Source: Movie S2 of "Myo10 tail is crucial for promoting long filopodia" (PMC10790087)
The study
The authors express different versions of the motor protein Myo10 in cultured COS-7 cells (full-length, tail-truncated, or with four point mutations in the coiled-coil region) and image filopodia, thin actin-rich protrusions, to test what the tail does in their formation and dynamics.

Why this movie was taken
It is one of three live-imaging movies, one per version. According to the supplement, this one shows Myo10 HMM, which lacks the tail (residues 1-938 kept) and ends in a GCN4 leucine zipper to force dimerization. Cells were co-transfected with LifeAct-GFP, which labels actin filaments (green), and mApple-fused Myo10 (red); the colours are inferred from the fluorophores. Single panel, confocal, 37 °C. Acquisition was one image every 2 s for 10 min; the file has 151 frames, so about 4 s per frame. The printed clock (min:s) runs from 00:00 to 09:58. Scale bar 10 µm.

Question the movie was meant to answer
How do filopodia and the Myo10 signal behave over 10 min in cells expressing this version: when do filopodia appear or disappear, and how do their lengths change?

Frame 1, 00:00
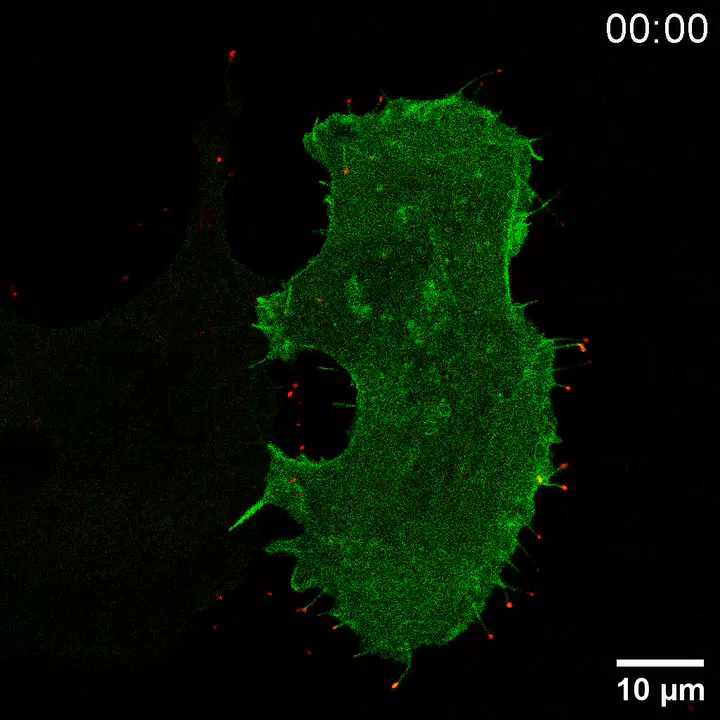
A COS-7 cell is holding many short filopodia at its margin, most capped by a spot of Myo10 HMM, so this tailless motor can already reach and concentrate at tips. Each filopodium is a bundle of actin filaments with their growing barbed ends at the tip. Myo10 walks toward barbed ends, so it accumulates where actin is added. Length reflects tip assembly against the retrograde flow that draws the bundle back into the cortex. The full-length tail binds membrane phosphoinositides and cargo such as integrins, and helps the motor dimerize. Here the zipper supplies the dimer, so the movie asks what two coupled motor heads can do without the rest of the tail.

LifeAct shows thin shafts of roughly 2–5 µm, densest along the convex right and lower edges, with Myo10 at their ends. Several shafts carry no detectable Myo10, perhaps because they hold too little or lie partly out of focus. The smooth concave edges, some lined by actin, are probably under contractile tension and bear fewer protrusions. The neighbour expresses little LifeAct yet has Myo10 spots beyond its edge, probably tips of filopodia whose shafts are too dim to see. Spots in the gap between the cells could belong to either. One frame cannot tell growing filopodia from retracting ones.

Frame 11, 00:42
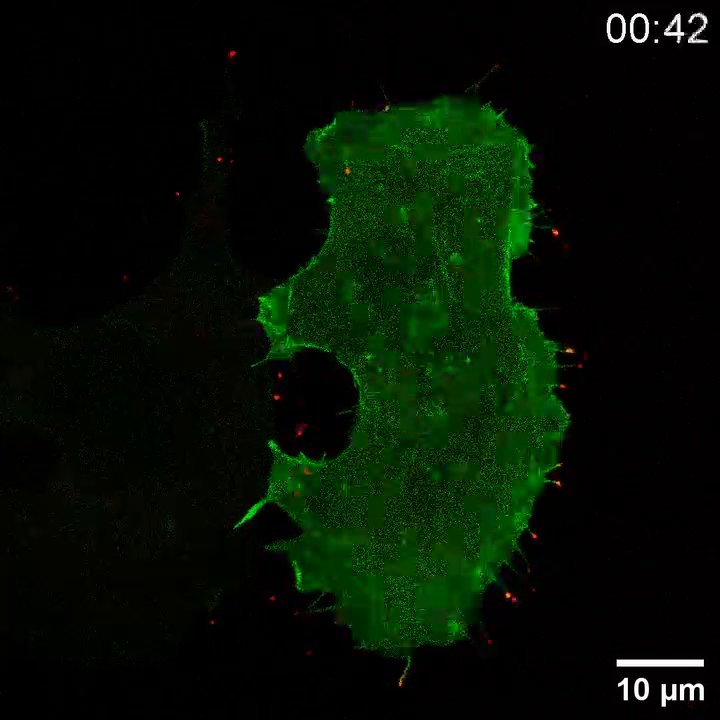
The filopodia along the convex right edge are mostly shortening, yet their tips keep Myo10. The tip of the long filopodium here draws back gradually by about 1.5–2 µm in 42 s, probably because retrograde flow is outpacing barbed-end assembly. Just below it, the cell edge advances by a similar distance, so lamellar actin growth also reduces the exposed length of nearby filopodia. Holding Myo10 HMM at a tip is therefore not enough to keep a filopodium extending. Some remain nearly steady, including the one at the bottom.

Higher on this edge, one tip gains strong Myo10 signal between 22 and 30 s without extending; the motor may have accumulated there, or the tip moved into focus. Myo10 spots in the gap shift toward the dim neighbour, which makes them more likely to be tips of its retracting filopodia. Patchy LifeAct in the cell body is compression, so interior actin changes cannot be judged.

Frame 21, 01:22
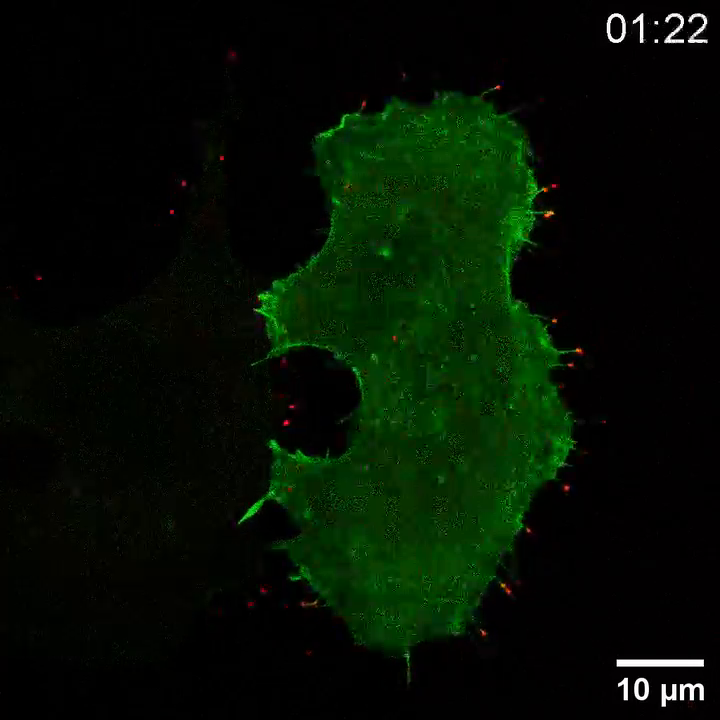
Filopodia on the convex edge are drawing back while other Myo10 tips become visible beside them. Midway along this edge, two neighbouring Myo10-tipped filopodia both shorten at a gradual pace, by about 0.8 and 1.2 µm. The upper pair of tips loses its inner cap after about 01:02 and keeps the outer one. The motor caps both shortening tips, so retrograde flow is probably outpacing actin assembly at each. Farther down, a faint Myo10 tip shows about 3–4 µm out from 01:10, before its shaft is clear. Heavy compression refreshes the edge in steps here, so apparent jumps in tip position are not reliable.

On the upper lobe, new Myo10 tips appear from about 01:02, on a patch where LifeAct already showed thin shafts. The motor may be loading onto existing bundles, though new growth or a focus shift is possible. The bright tip just below drifts sideways toward one of these until they nearly merge, as happens when neighbouring bundles pivot and zip together.

The bottom filopodium loses its Myo10 yet keeps nearly its full length, so a bundle can outlast its detectable motor cap, at least briefly.

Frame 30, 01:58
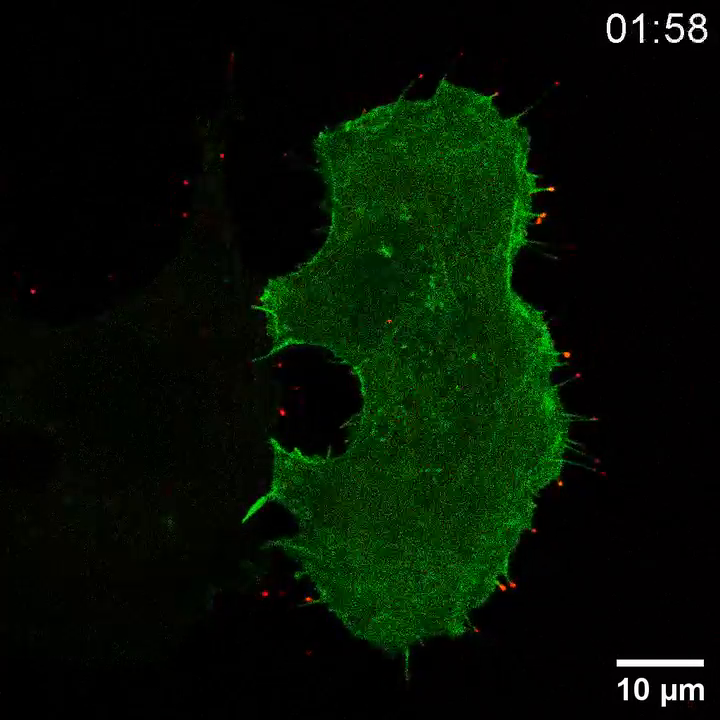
Filopodium initiation and extension now outpace retraction at some sites, while neighbouring protrusions still shorten. At the upper right corner, a faint Myo10-tipped filopodium extends by about 2 µm to roughly 6 µm, and a thin shaft with a Myo10 tip becomes clear on the top edge. On the convex right edge, two slender filopodia are clearly out by about 01:38. The lower tip advances by about 1.5 µm to a length near 5 µm, whereas the upper one slowly draws back by about 1 µm to 3–4 µm. Myo10 HMM at both tips is modest, so extension does not seem to need a large motor cap; a little may suffice to follow or help the growing barbed ends. LifeAct compression is easing, so some shafts may look newer than they are.

Also on this edge, the strongly Myo10-capped filopodium above them draws back by about 1.5 µm, although its tip stays bright. Perhaps barbed-end assembly has slowed there, and shortening concentrates motors already at the tip. Another LifeAct shaft, below the upper lobe's bright tips, lengthens with little detectable Myo10, so motor brightness and growth are poorly matched here.

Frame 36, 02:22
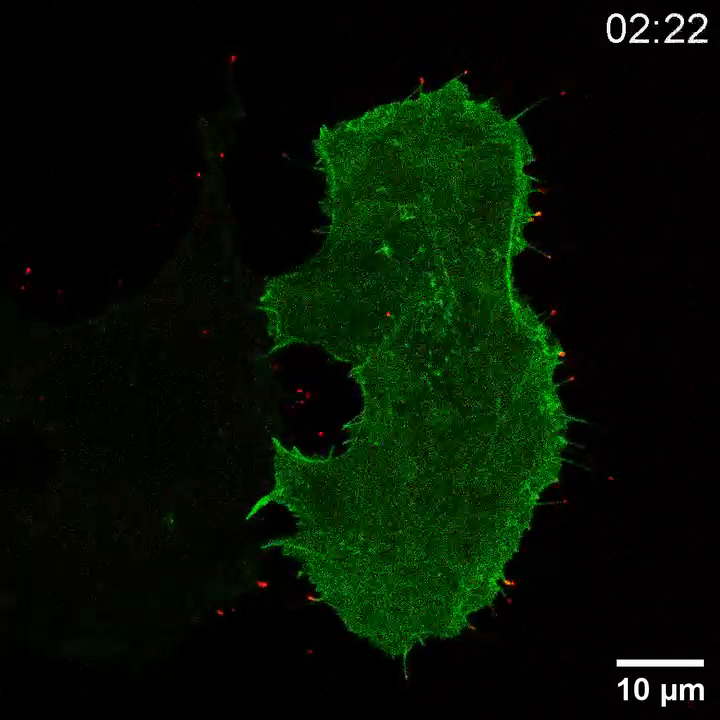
Filopodia keep turning over, and the Myo10 HMM caps themselves are proving dynamic. On the upper lobe, the uppermost bright tip draws back by about 1 µm and dims sharply only near the end, around 02:18–02:22. Motors may be detaching as barbed-end growth fails, or the tip may be leaving focus. The LifeAct shaft below, which had lengthened with little Myo10, now shows a clear cap as it shortens slightly, so motor gain need not coincide with extension.

On the convex edge, one slender filopodium's tip advances slowly by about 1 µm, reaching roughly 6 µm, while the shaft above it loses its detectable cap and shortens. New Myo10 tips emerge higher up, from about 02:14, and lower down, on a thin 3 µm shaft. The long upper-right filopodium swings sideways with little length change.

In the gap, Myo10 spots now lie farther from the dim neighbour, probably because its filopodia are re-extending, though individual spots are hard to match.

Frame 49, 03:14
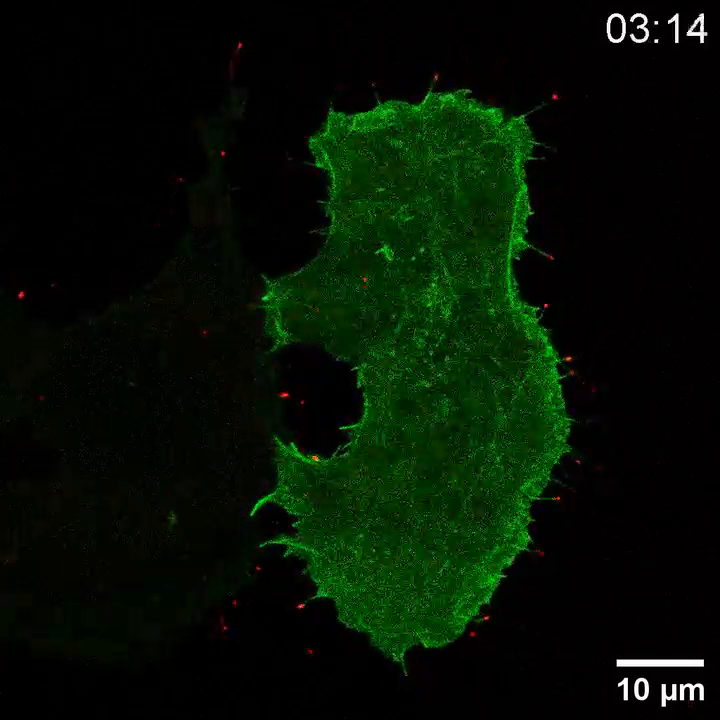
Exposed filopodial length is changing through tip movement and remodelling of the cell edge beneath. The long upper-right filopodium shortens from about 6 to just over 4 µm as its tip draws back and the edge advances, yet its Myo10 HMM cap brightens. On top, the actin-rich peak withdraws, and a Myo10-tipped filopodium becomes visible beside it by 02:46, now roughly 2 µm beyond the lamella; the edge at its own base recedes very little.

Caps are also lost: the upper lobe's bright tip fades around 02:50–02:58, and the farthest tip on the convex edge disappears by then, through collapse or defocus. The bottom filopodium still persists without a clear cap, so bundles can outlast one for longer than "briefly".

In the gap, most Myo10 spots draw together toward the dim neighbour, reversing their apparent re-extension. One instead reaches the LifeAct-bright cell's edge, perhaps a retracting tip of that cell.

A Myo10 spot over the cell body travels about 5 µm, perhaps a sweeping dorsal filopodium tip; transport on tail-bound cargo is unlikely.

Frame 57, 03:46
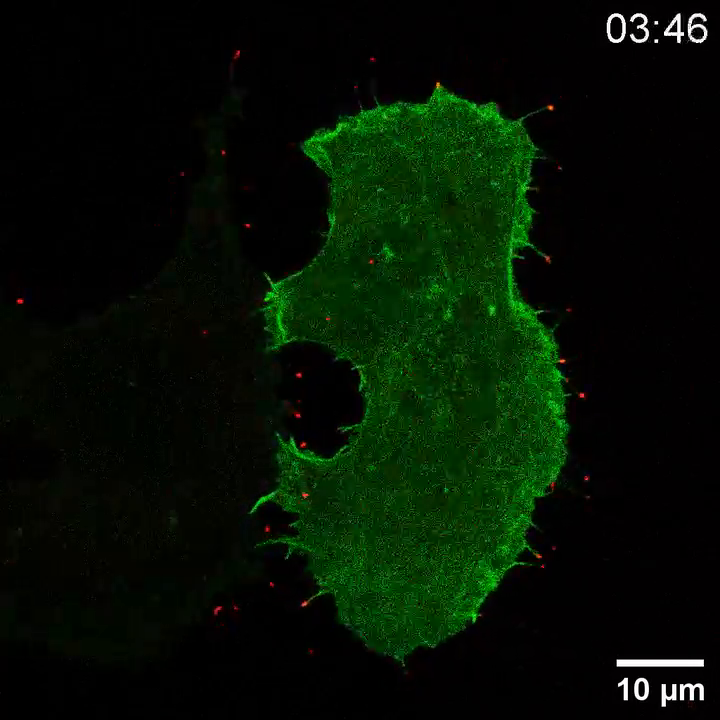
Filopodia are extending quickly at a few sites while retraction or edge advance shortens others. On the upper convex edge, a faint Myo10 HMM tip runs out past an existing cap from about 03:22 and lies about 3 µm beyond the cortex by 03:34, then holds. The older cap stays within 1 µm of the cortex and fades. A tip growing on from a stalled one resembles the second-phase elongation described for overexpressed full-length Myo10 [PMC11527427], although a second, neighbouring filopodium would look similar. On top, a Myo10 spot now lies about 5 µm out beyond a partly visible shaft, so that filopodium probably extended too.

The neighbouring top filopodium is absorbed from both ends: its tip draws back by just under 1 µm while the edge rises about 1 µm into a peak around its shaft, leaving its bright cap almost at the cortex. At the lower edge, two Myo10 tips reach the cortex or disappear, and the long-lived bottom filopodium shortens by about 1 µm near 03:42. The concave upper-left edge loses its fine shafts as it smooths, perhaps under tension.

Myo10 spots in the gap spread away from the dim neighbour again, consistent with re-extension. The presumed dorsal tip travels another 2 µm, mostly before 03:34.

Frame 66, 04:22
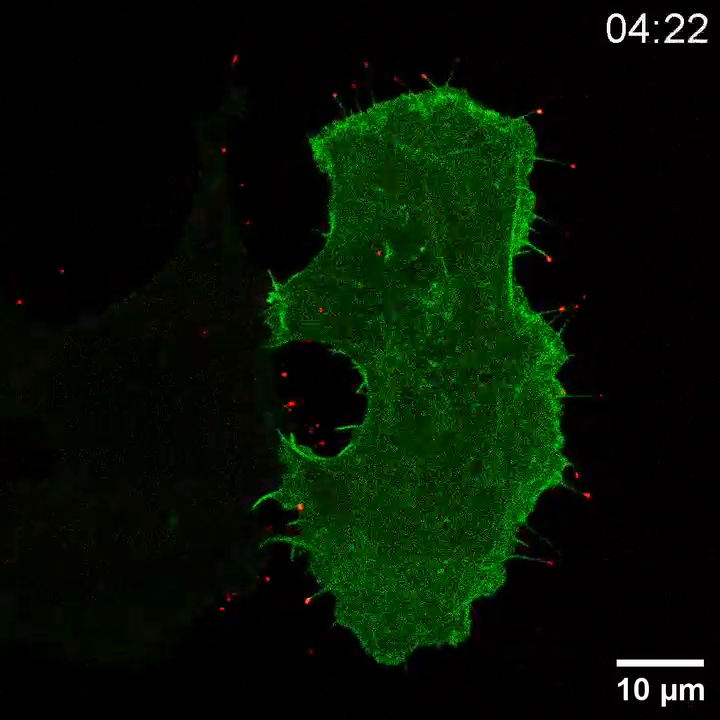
Several filopodia are lengthening while neighbours are drawn in, so tip assembly is still set filopodium by filopodium. Just below the upper right corner, a faint tip advances about 1.5 µm by 04:02 and gains Myo10 HMM, giving a clear shaft of roughly 4.5 µm that then holds. The corner filopodium meanwhile shortens from about 3.5 to 2.3 µm with its cap still bright.

On the convex edge, a strongly capped tip moves in about 2 µm to the cortex, fastest at first, carrying its Myo10 with it. Motors thus need not leave before a filopodium collapses. A thin 4.5 µm shaft beside it becomes clear only at the end, probably by swinging into focus, since so fast an extension is unlikely.

Along the top, more Myo10-tipped filopodia appear as the peak flattens, re-exposing a shaft there. At the bottom, the long-lived filopodium disappears as the edge advances about it. Spots in the gap now move in opposing directions, perhaps because they belong to both cells.

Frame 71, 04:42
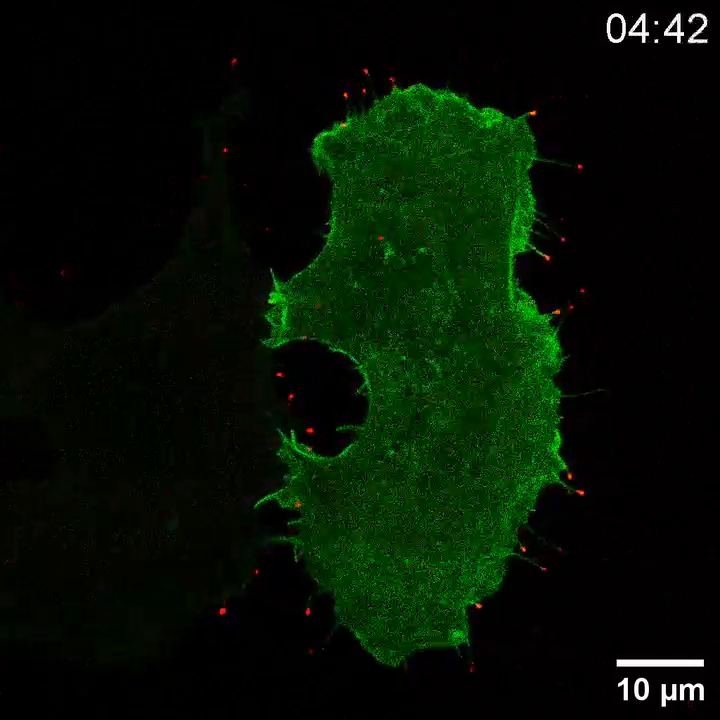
Filopodia are starting and collapsing within seconds of each other, so the cell is redistributing its protrusions rather than extending or withdrawing them together. Near the peak of the top edge, two filopodia are lost; one's Myo10 HMM tip stays out until about 04:30, then reaches the cortex within roughly 8 s, helped slightly by edge advance. At the lower right, new Myo10 tips appear on short protrusions, one from about 04:30 and another, about 2.5 µm long, at the bottom corner by 04:42.

Below the upper right corner, the filopodium that had held at 4.5 µm creeps on to about 5 µm with its cap intact. The thin shaft on the convex edge loses its cap after about 04:30 yet stays about 5 µm long; either the bundle outlasts its detectable motor, or its bent end has left focus. On the concave stretch between them, fine shafts lengthen and one gains a clear Myo10 tip.

The presumed dorsal tip stays still, then jumps about 1.6 µm in the last 4 s, more like a pivoting filopodium than steady transport.

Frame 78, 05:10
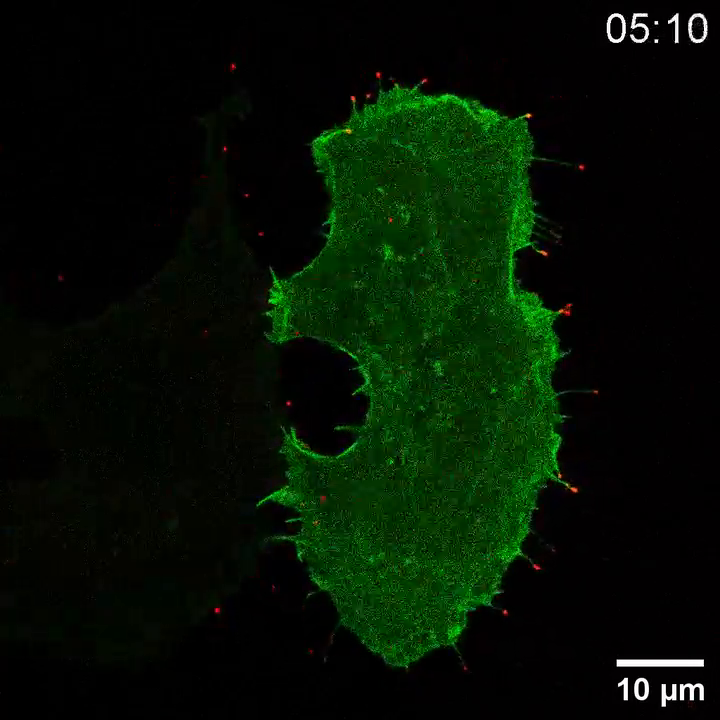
Retraction and extension continue side by side, and one filopodium shows how a cap can return during shortening. The thin convex-edge shaft draws back from about 5 to 4 µm, and a Myo10 HMM tip reappears there by 05:06. Motors may have reloaded, or its bent end came back into focus.

Higher on this edge, three capped tips crowd together: the farthest moves in about 2 µm and the middle one about 1 µm, leaving their caps almost touching, probably through retraction with some pivoting or zippering. At the lower right, a new Myo10 tip leaves the cortex beside an older one from about 04:50 and advances roughly 1.6 µm by 05:06 as the older cap fades. The long upper-right filopodium holds steady at about 5 µm.

On top, another Myo10-tipped filopodium shows from about 04:50, while the edge exposes short actin shafts and capped tips shift sideways. In the gap, one spot vanishes by 04:46 and another reaches the LifeAct-bright edge around 04:58, supporting mixed ownership.

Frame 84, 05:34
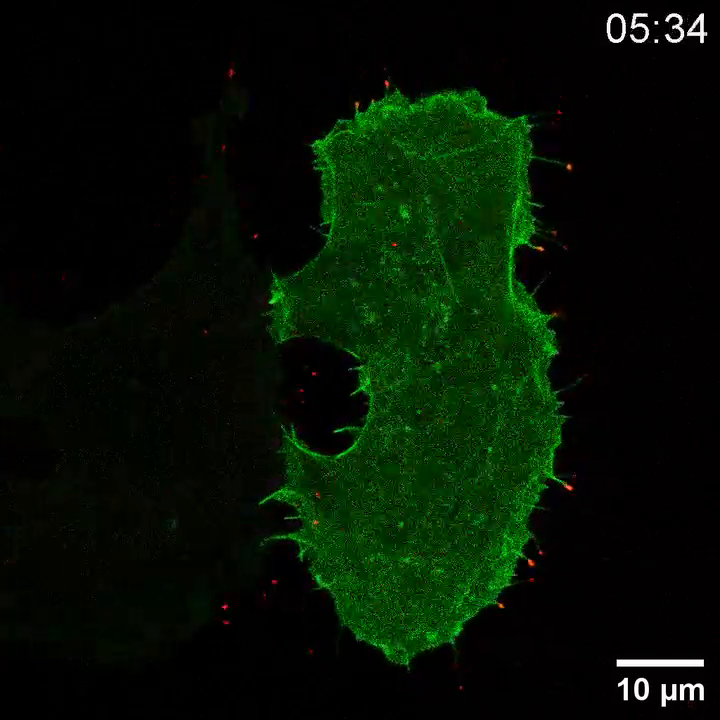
Filopodia along the upper right side are extending and retracting at once, so each tip still sets its own balance. At the corner, a dim Myo10 HMM spot appears about 1.5 µm beyond the bright stub at 05:18 and advances roughly another 2 µm on a faint shaft by 05:34. The stub's own cap stays put until about 05:22, then fades. This again resembles a new extension from a stalled tip, though a separate bundle coming into focus is possible; either way, the advancing tip carries only a small motor pool. The long filopodium just below draws back steadily from about 5 to 4 µm with its cap intact, as if retrograde flow now outpaces assembly.

Paired tips on the convex edge shorten and dim to one faint spot, while a thin uncapped shaft emerges above. The thin convex-edge shaft swings upward as its cap fades. At the bottom corner, a second faint tip shows about 2 µm beyond the existing cap at 05:18 and then barely moves, too abrupt a change to tell extension from entry into focus.

The presumed dorsal tip reverses, travelling about 3.5 µm back from the top edge until 05:30 before turning again. Such reversals fit a sweeping filopodium better than one-way transport.

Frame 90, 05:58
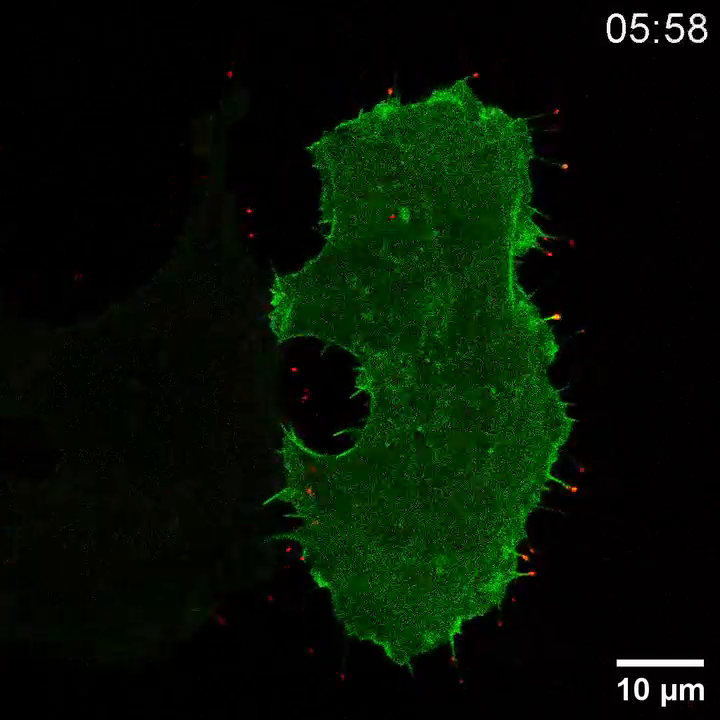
The cortex is now building new protrusions at some sites while established filopodia mostly hold or retract. On the upper convex edge, a short filopodium's Myo10 HMM cap brightens sharply around 05:46, with little tip advance. Motors may have loaded there, or the tip came into focus; either way, cap gain is again uncoupled from elongation.

On top, the blunt edge sharpens into a peak, and a Myo10-tipped filopodium projects from it by 05:58, suggesting that branched lamellar actin is converging into a bundle. One capped neighbour reaches the cortex or disappears by 05:54. The corner filopodium holds the reach it gained, while the one below shortens slightly.

The thin convex-edge shaft is lost, through collapse or defocus. At the bottom corner, LifeAct strengthens along the shaft though the far tip hardly moves, consistent with more filaments joining the bundle.

The presumed dorsal tip heads back toward the top edge, covering about 3 µm in two bursts separated by a pause.

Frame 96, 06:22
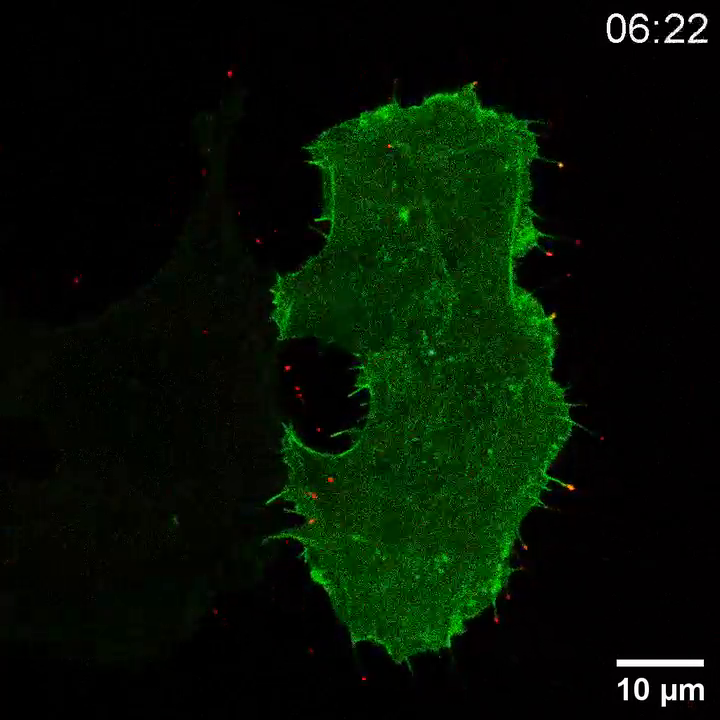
Retraction now dominates along the upper right side, while tips elsewhere pivot or hold. The corner filopodium draws back slowly with its Myo10 HMM cap until 06:18; at 06:22 only a short, uncapped shaft of about 2 µm is visible, so motor loss or defocus came late. Below it, the edge advances and the tip retreats slightly, leaving about 2.7 µm exposed. The top peak's filopodium is also nearly absorbed.

At the lower right, three bright caps become two faint ones, mostly by 06:10, as the lowest draws back about 1 µm. Fewer motors may be held where barbed-end growth has slowed.

On the convex edge, a drifting tip disappears after 06:14. A different cap shows over 3 µm away at 06:18, beyond a LifeAct shaft already projecting there, so these are probably two filopodia, with the second cap loading or entering focus.

Near the dim neighbour, one of three Myo10 spots over the cell moves about 2 µm inward, perhaps an overlapping filopodium. The presumed dorsal tip is no longer traceable: a spot nearer the top edge could be it or another tip.

